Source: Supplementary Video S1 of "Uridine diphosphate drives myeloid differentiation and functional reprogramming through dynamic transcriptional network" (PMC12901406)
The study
The authors treat human peripheral blood mononuclear cells (PBMCs), freshly isolated from healthy donors, with the extracellular nucleotide UDP and test whether it affects monocyte proliferation, differentiation, uptake of bacteria and apoptotic cells, and gene expression.

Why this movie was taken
It belongs to the bacterial phagocytosis assay. PBMCs (5 × 10^6) were mixed with 50 µL of E. coli DH5α (OD600 0.6) carrying a red fluorescent protein (RFP) plasmid, and moved at once to a live-cell microscope (37°C, 5% CO2, 20X). By its number this is the untreated culture, without UDP; Video 2 is the culture with 100 µM UDP, pretreated for 2 h. The frames carry no treatment label, so this rests on the file name. Single panel: transmitted light in grey, RFP bacteria in red. The paper describes the videos as 90 min time-lapses; 262 frames, no printed clock, frame interval not stated. Scale bar 50 µm.

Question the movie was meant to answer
Do PBMCs take up the red bacteria during co-culture, when, and how much?

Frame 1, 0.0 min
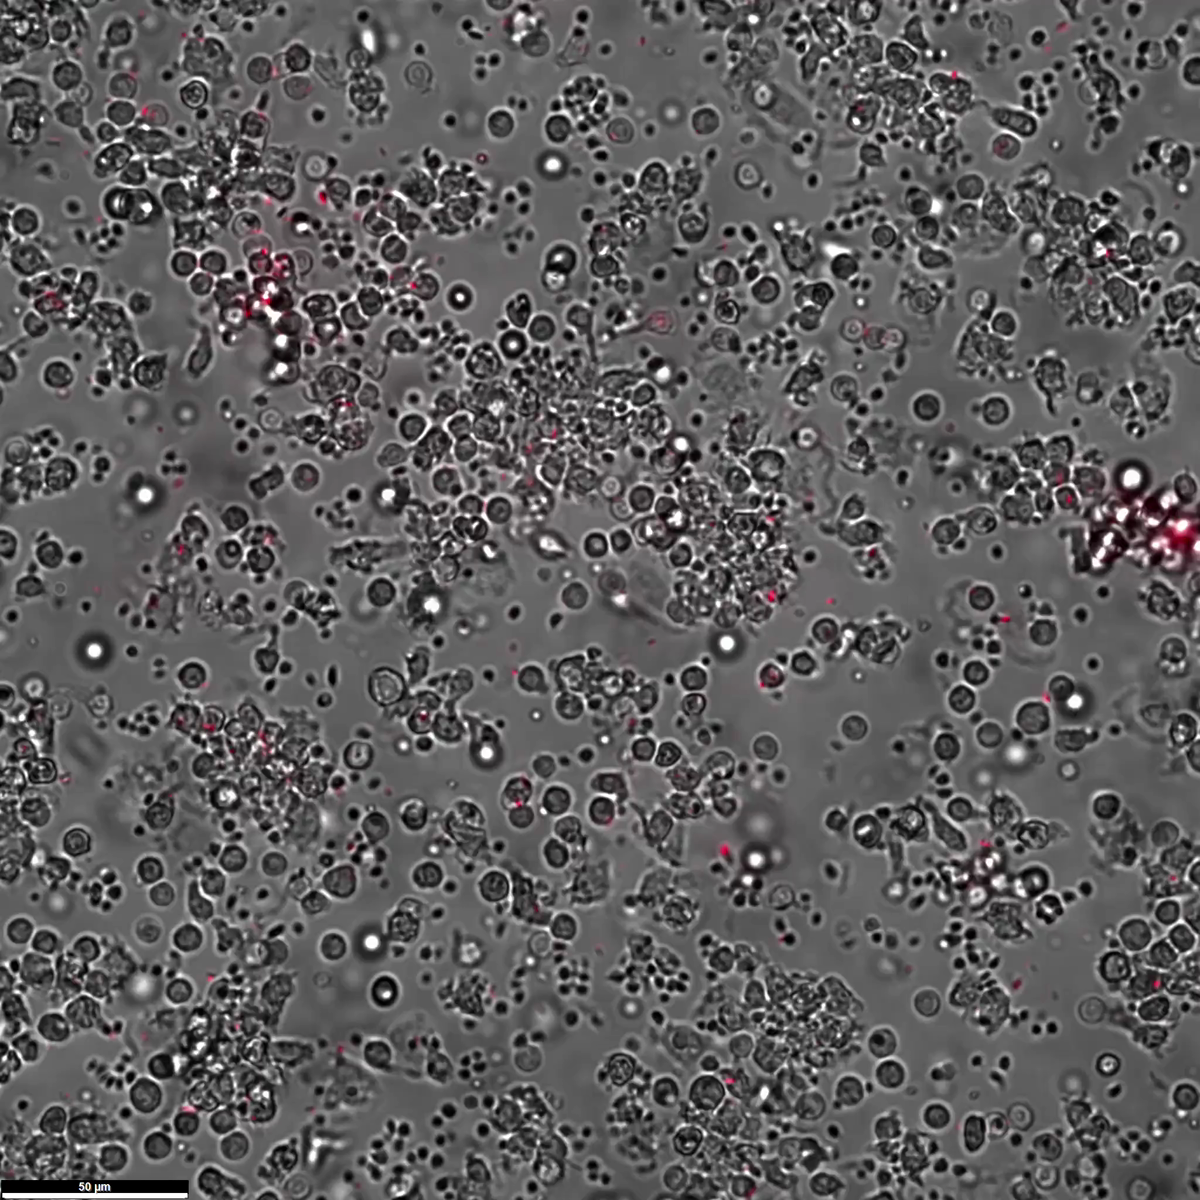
This is a mixed blood-cell community meeting live bacteria. PBMCs contain lymphocytes, probably the many smooth, round cells about 7 µm across, and monocytes, probably the larger, granular, irregular or elongated cells. The dots of 2–3 µm between them are most likely carried-over platelets. Monocytes are the main professional phagocytes here: from other work, they recognise E. coli through pattern-recognition, scavenger and opsonin receptors, extend an actin-driven cup around it, and seal it into a phagosome that acidifies and digests it. UDP signals mainly through the receptor P2Y6, which promotes uptake in microglia. This culture presumably shows the baseline without added UDP.

The encounter has already begun. Some RFP bacteria lie free as single short rods, while others touch or overlap cells, and two dense RFP accumulations sit among clumped cells. Several cells are already spread or elongated, and many are aggregated with platelet-sized bodies, so settling and adhesion probably preceded the first frame. Contact is not uptake, though: in a single transmitted-light view, a bacterium on top of a cell looks like one inside it, and the dense accumulations could be bacterial clumps, trapped bacteria or loaded phagocytes. Stronger evidence would be a free rod being captured, drawn inward, and then moving with its cell.

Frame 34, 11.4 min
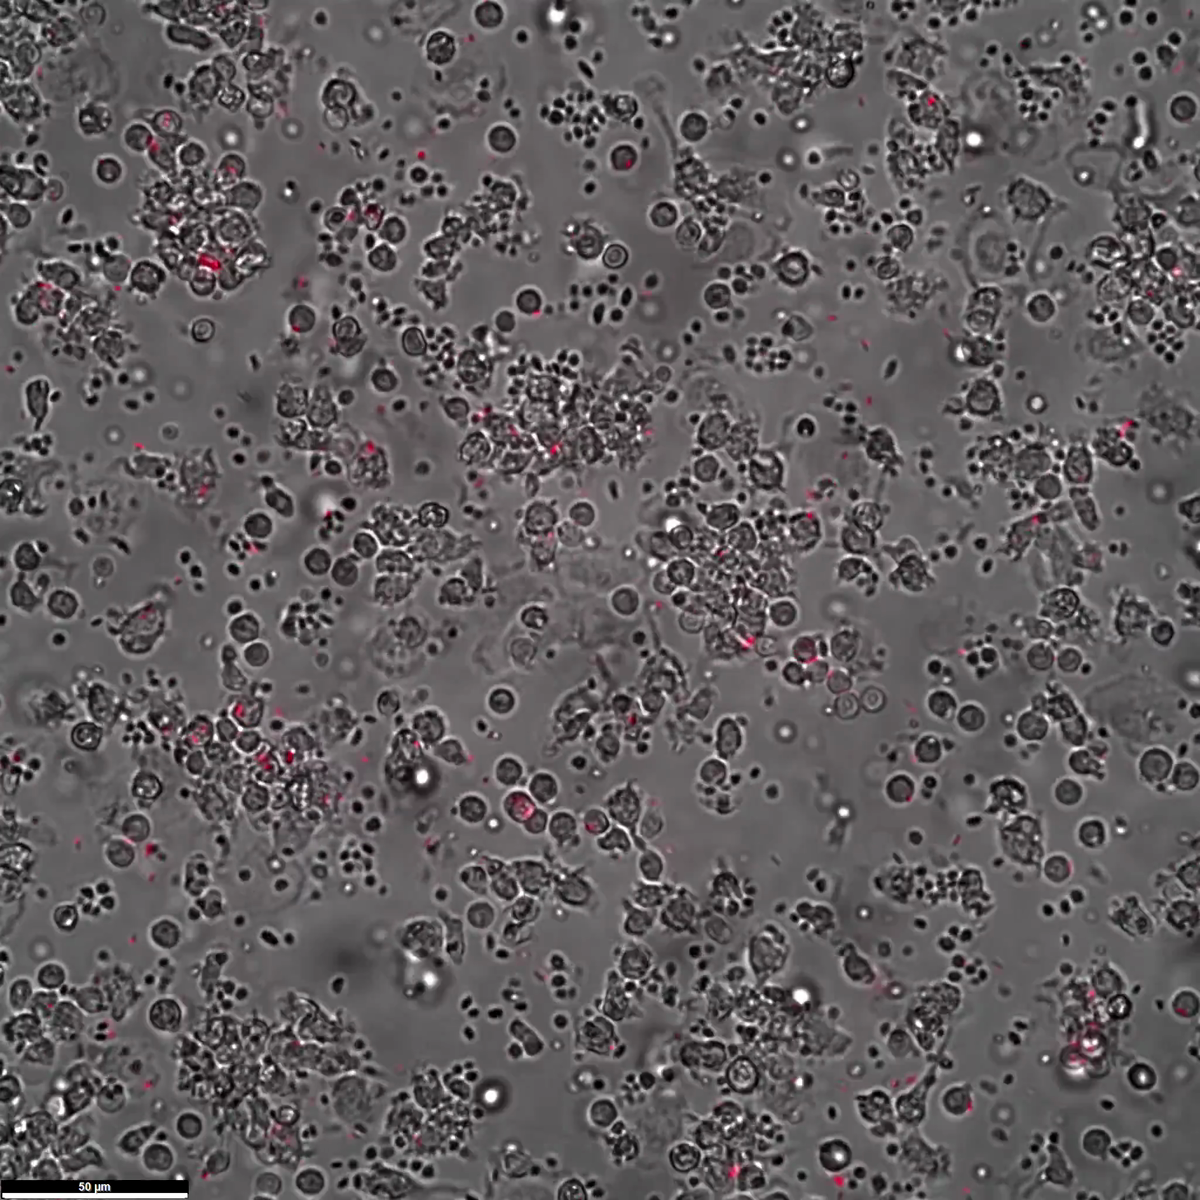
The culture is shifting from mixing to stable contact: suspended cells appear to be settling, while adherent cells hold clusters that keep gathering RFP bacteria. Fewer out-of-focus floating cells remain, and the large central and lower-left aggregates persist. RFP stays with the lower-left aggregate as its cells rearrange. These irregular cells, probably monocytes, are likely remodelling actin and tightening adhesions, with platelets perhaps bridging them.

The two dense RFP accumulations from the start did not stay put, and similar ones appear briefly elsewhere, so they are better read as loose, drifting clumps of bacteria and cells than as settled, loaded phagocytes.

Firmer evidence of retention comes from a round cell below the centre, which appears to keep its RFP throughout. That suggests firm binding or early uptake, but its round shape does not identify it as a monocyte. Other round cells carry RFP only at their rims, consistent with surface attachment. Free rods remain, and no complete engulfment can be followed.

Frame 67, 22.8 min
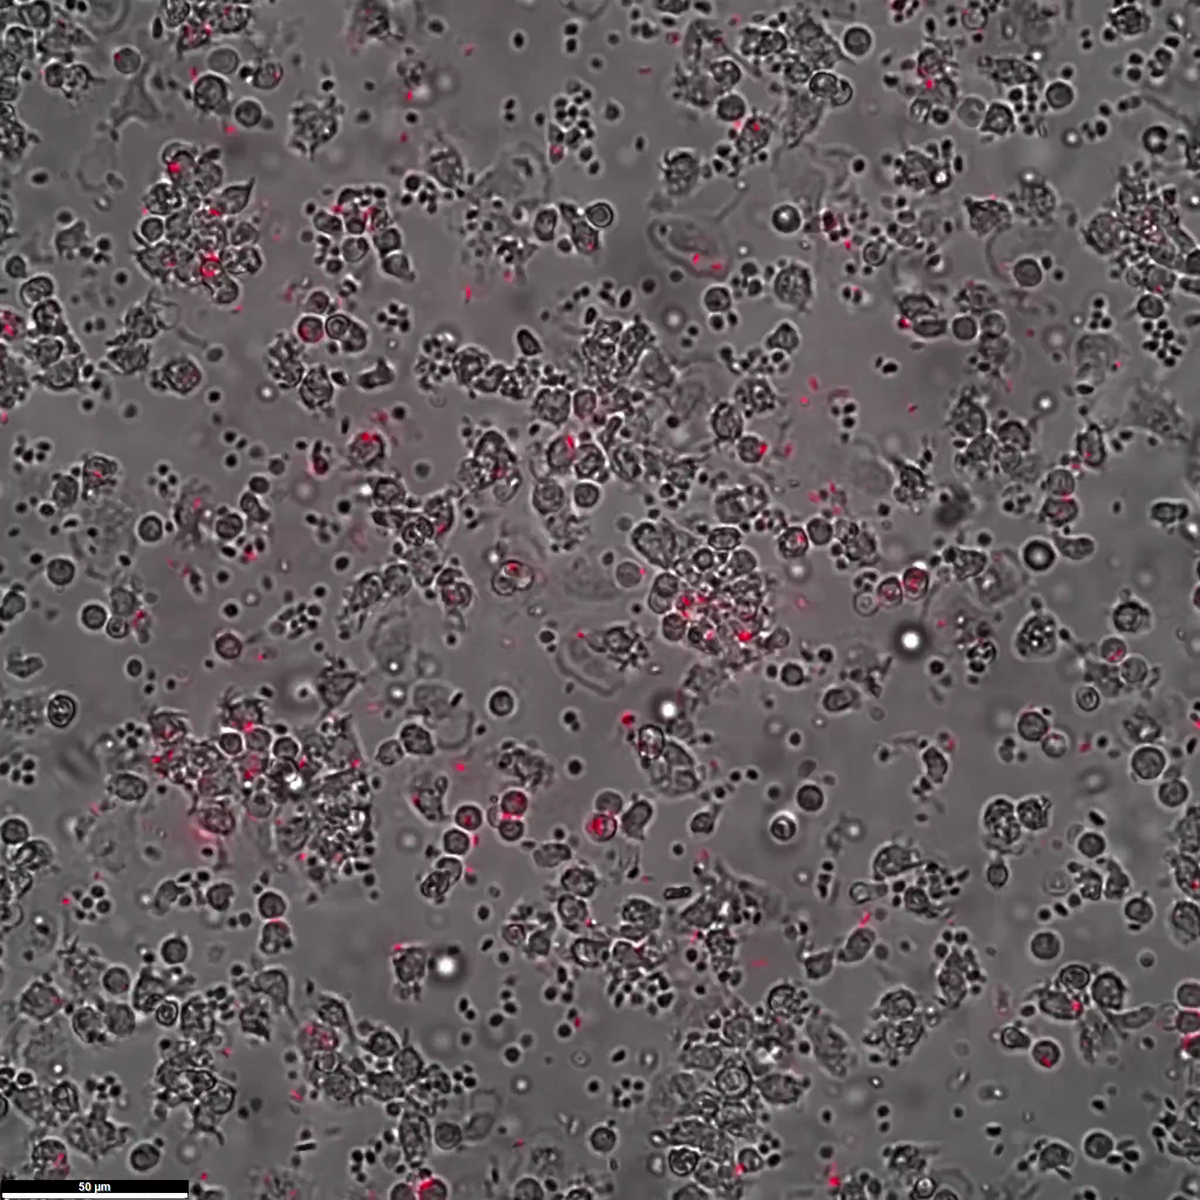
Bacteria are accumulating on the PBMCs faster than they are visibly engulfed. The central aggregate shows this best: it had a few RFP spots, mainly near its edge, and now has several among its cells, while the upper-left and lower-left aggregates keep theirs. Settling rods are probably being trapped by adhesion receptors and in the gaps between cells. Bacterial growth could also add signal, since E. coli can double in 20–30 min in rich medium.

RFP persists at the site of the round cell below the centre, but neighbours come and go. It now lies largely between two touching cells, with another RFP-rich cell beside them, so retention by a single cell is less certain than I suggested and surface binding is at least as likely.

Very flat cells, probably spreading monocytes, show thin, lamella-like margins. Rods overlie one near the top, a plausible site of capture. Bright clumps again appear and vanish, supporting drift; free rods remain, and no complete engulfment can be followed.

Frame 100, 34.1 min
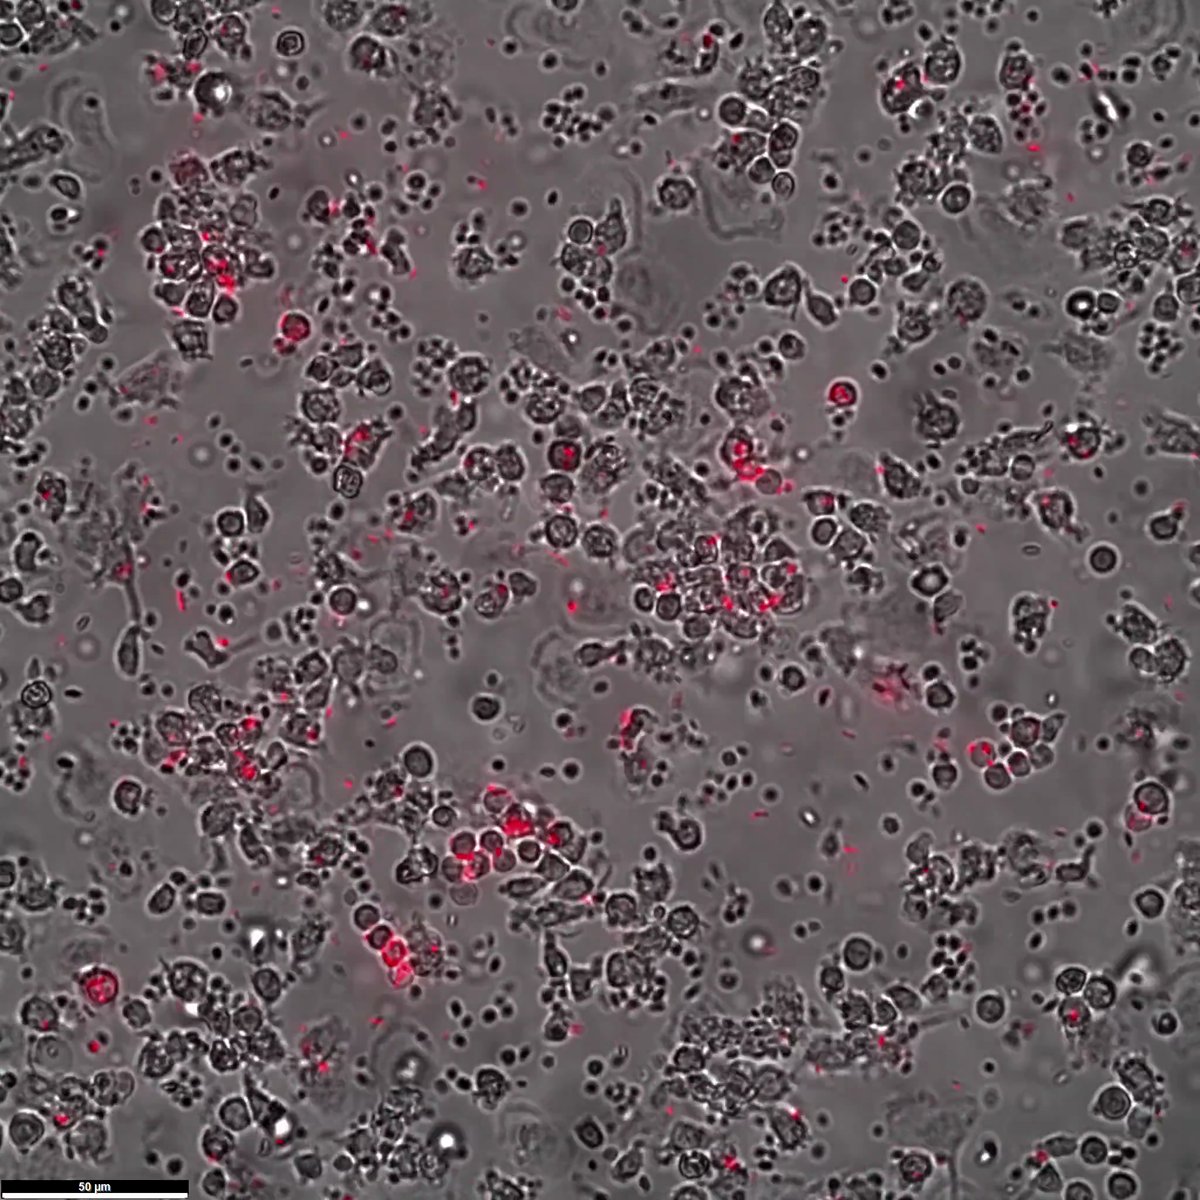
Bacteria-bearing cells are now sticking to one another, so RFP is concentrating in multicellular clusters. Below the centre, the short chain of round cells and the nearby RFP-rich cell come together by about 28 min, then their cluster gains brighter signal along cell borders and junctions. Bacteria, platelets or leukocyte adhesion molecules could be bridging the cells; crawling or drift may bring them into contact. Newly settled rods and bacterial growth could both add RFP.

Two other round cells, one beside the upper-left aggregate and one to the upper right of centre, keep RFP in nearly the same place for several minutes. This supports stable attachment better than passing drift, which my earlier notes stressed. Their signal lies largely around the rim, though, favouring surface-bound bacteria over phagosomes, and their small, round form is more typical of lymphocytes. The bright patch beside the central aggregate peaks and then shrinks, so not all contacts last. No complete engulfment can be followed.

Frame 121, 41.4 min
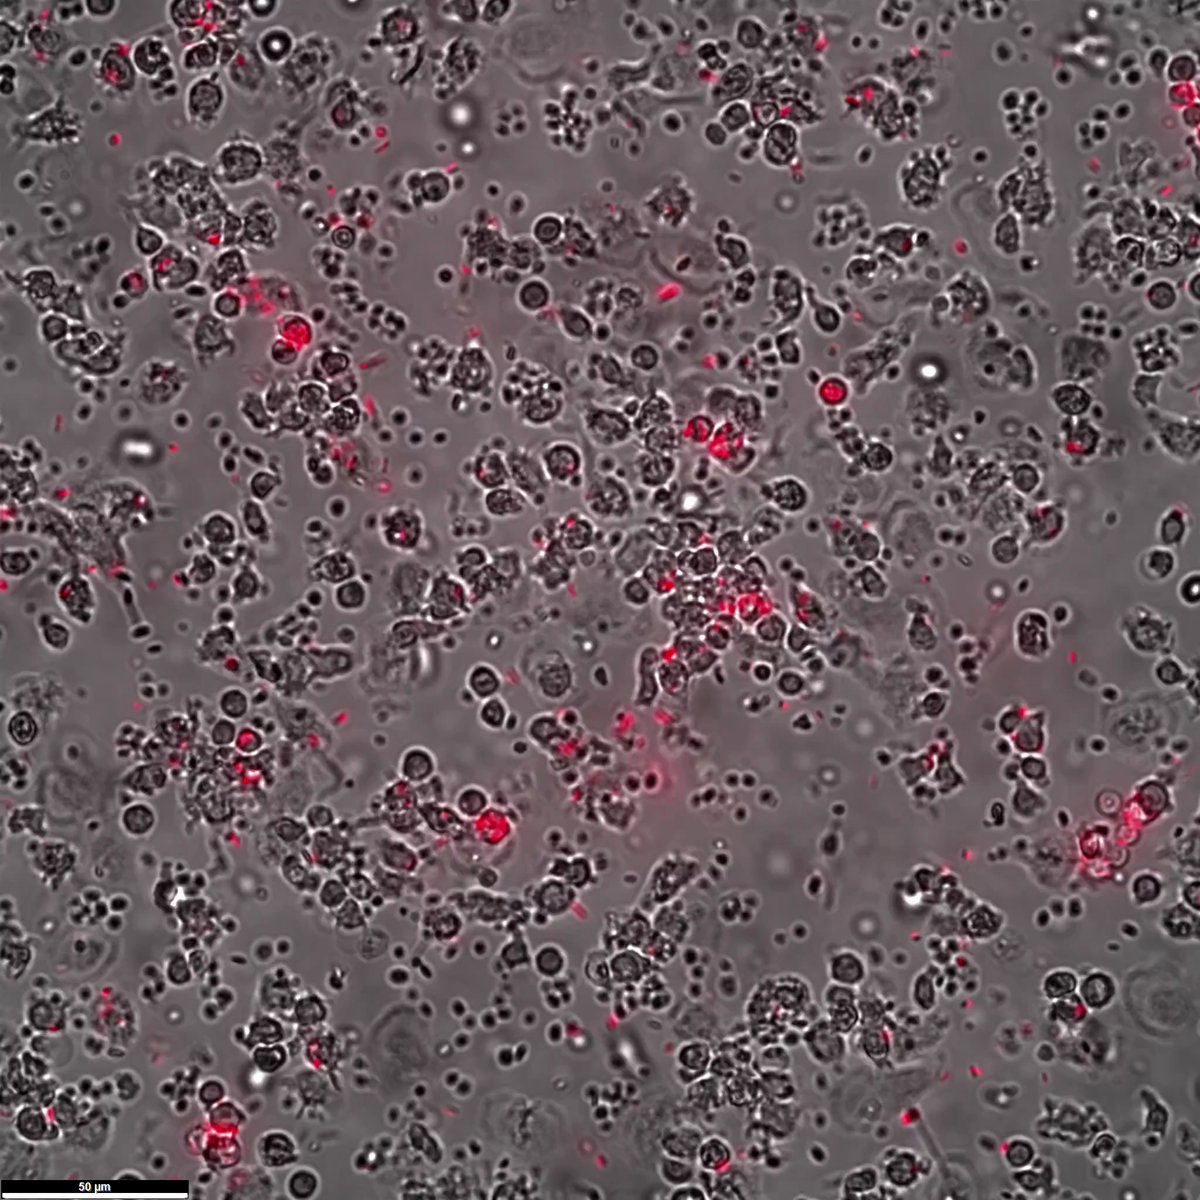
Cell–cell contacts in the bacteria-bearing clusters prove reversible, while RFP stays concentrated on a few hubs. Below the centre, the RFP-bearing chain is reorganised within about 2 min: most round cells leave or are displaced, and by about 38 min a compact RFP-rich body remains with only one or two round neighbours. It then holds its place through 41 min. Such rapid loss suggests weak bridging, perhaps by bacteria or platelets, pulled apart by drift or cell crawling, so my earlier picture of progressive clustering was too strong. The upper-left aggregate also loosens.

The two round cells noted before still carry RFP, now more across their faces than around their rims. More bacteria may have bound above or below them, or some may have entered; a focus shift could look similar. The RFP-rich group above the central aggregate also persists, and the aggregate retains a bright patch. Elsewhere, RFP-bearing groups have appeared near the right edge and at lower left. Retention is better supported now, but no engulfment can be followed.

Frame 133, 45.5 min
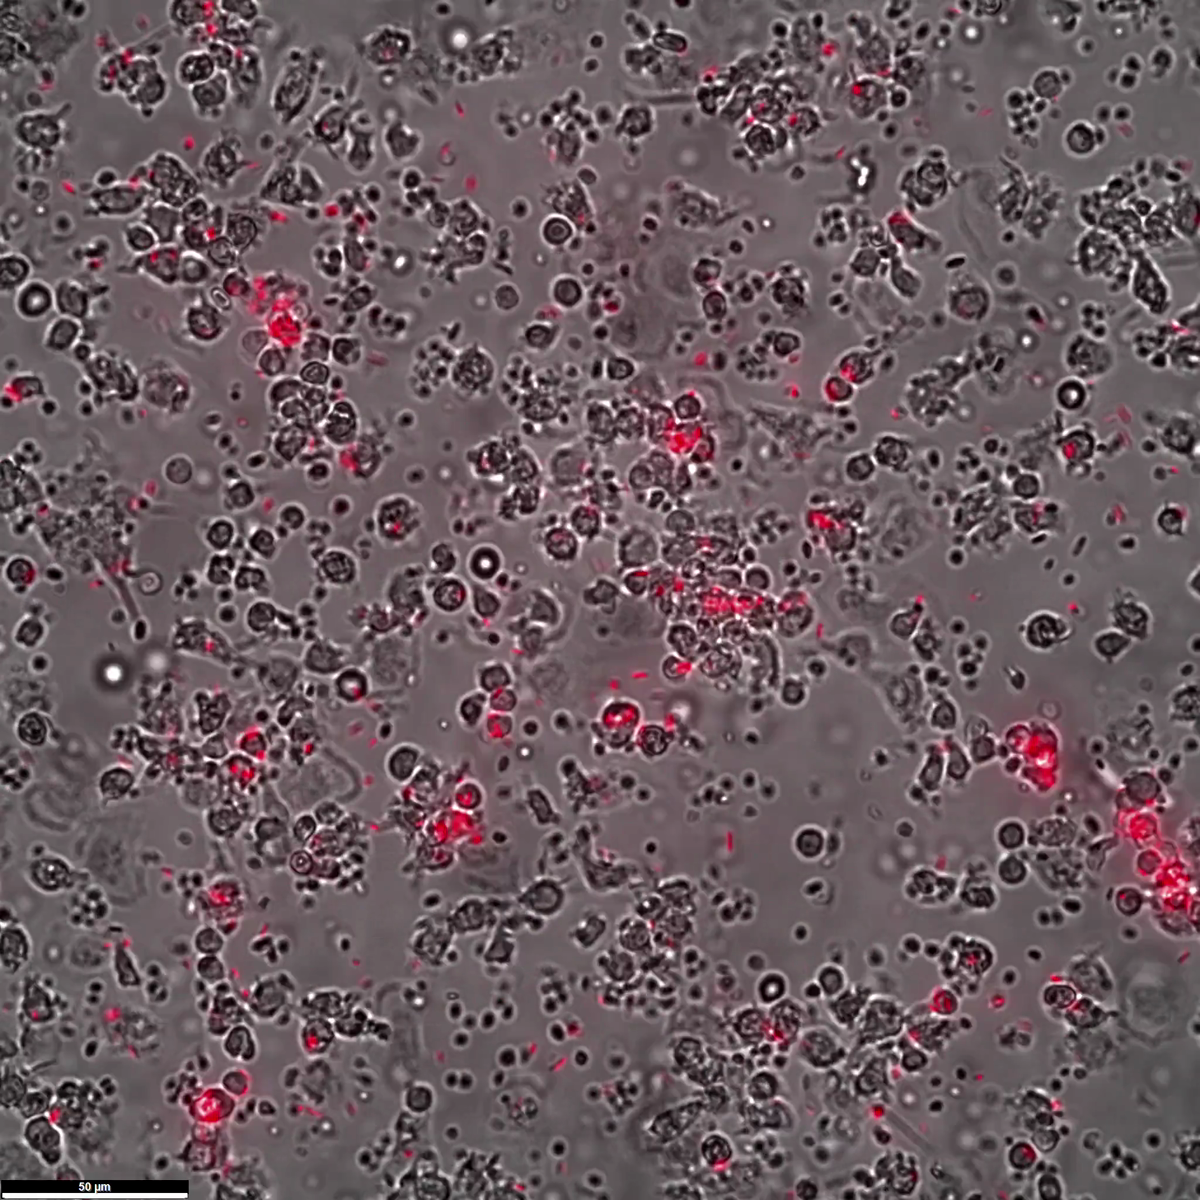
Bacteria are now moving from cell to cell, both by contact and as pre-formed assemblies. The round cell to the upper right of centre, which had gained its RFP slowly while staying put, is met at about 43 min by a granular, ruffled cell, probably a monocyte, that carried almost none. Between 43.4 and 45.2 min RFP appears at their contact and then as a patch on the granular cell's margin, while the round cell loses about half of its signal and keeps mainly a rim. A loss matched by a neighbour's gain favours transfer of surface-held bacteria, which also implies that much of the round cell's load was outside it. In other work, pig macrophages were reported to take E. coli from the surface of red blood cells (PMC6410693). Here the patch could still be only stuck to the granular cell.

Near the right edge, a string of round cells coated with RFP lengthens, and by 44.1 min a second RFP-rich string lies beside it. A neighbouring trio that had carried only spots of RFP gains bright streaks, and by 45.5 min it is a compact, RFP-rich clump, while most of the second string has gone. A gain this fast cannot be bacterial growth and is unlikely to be uptake; the drifting string more probably merged with the trio or shed bacteria onto it. Below the centre, the compact body persists within a mixed group.

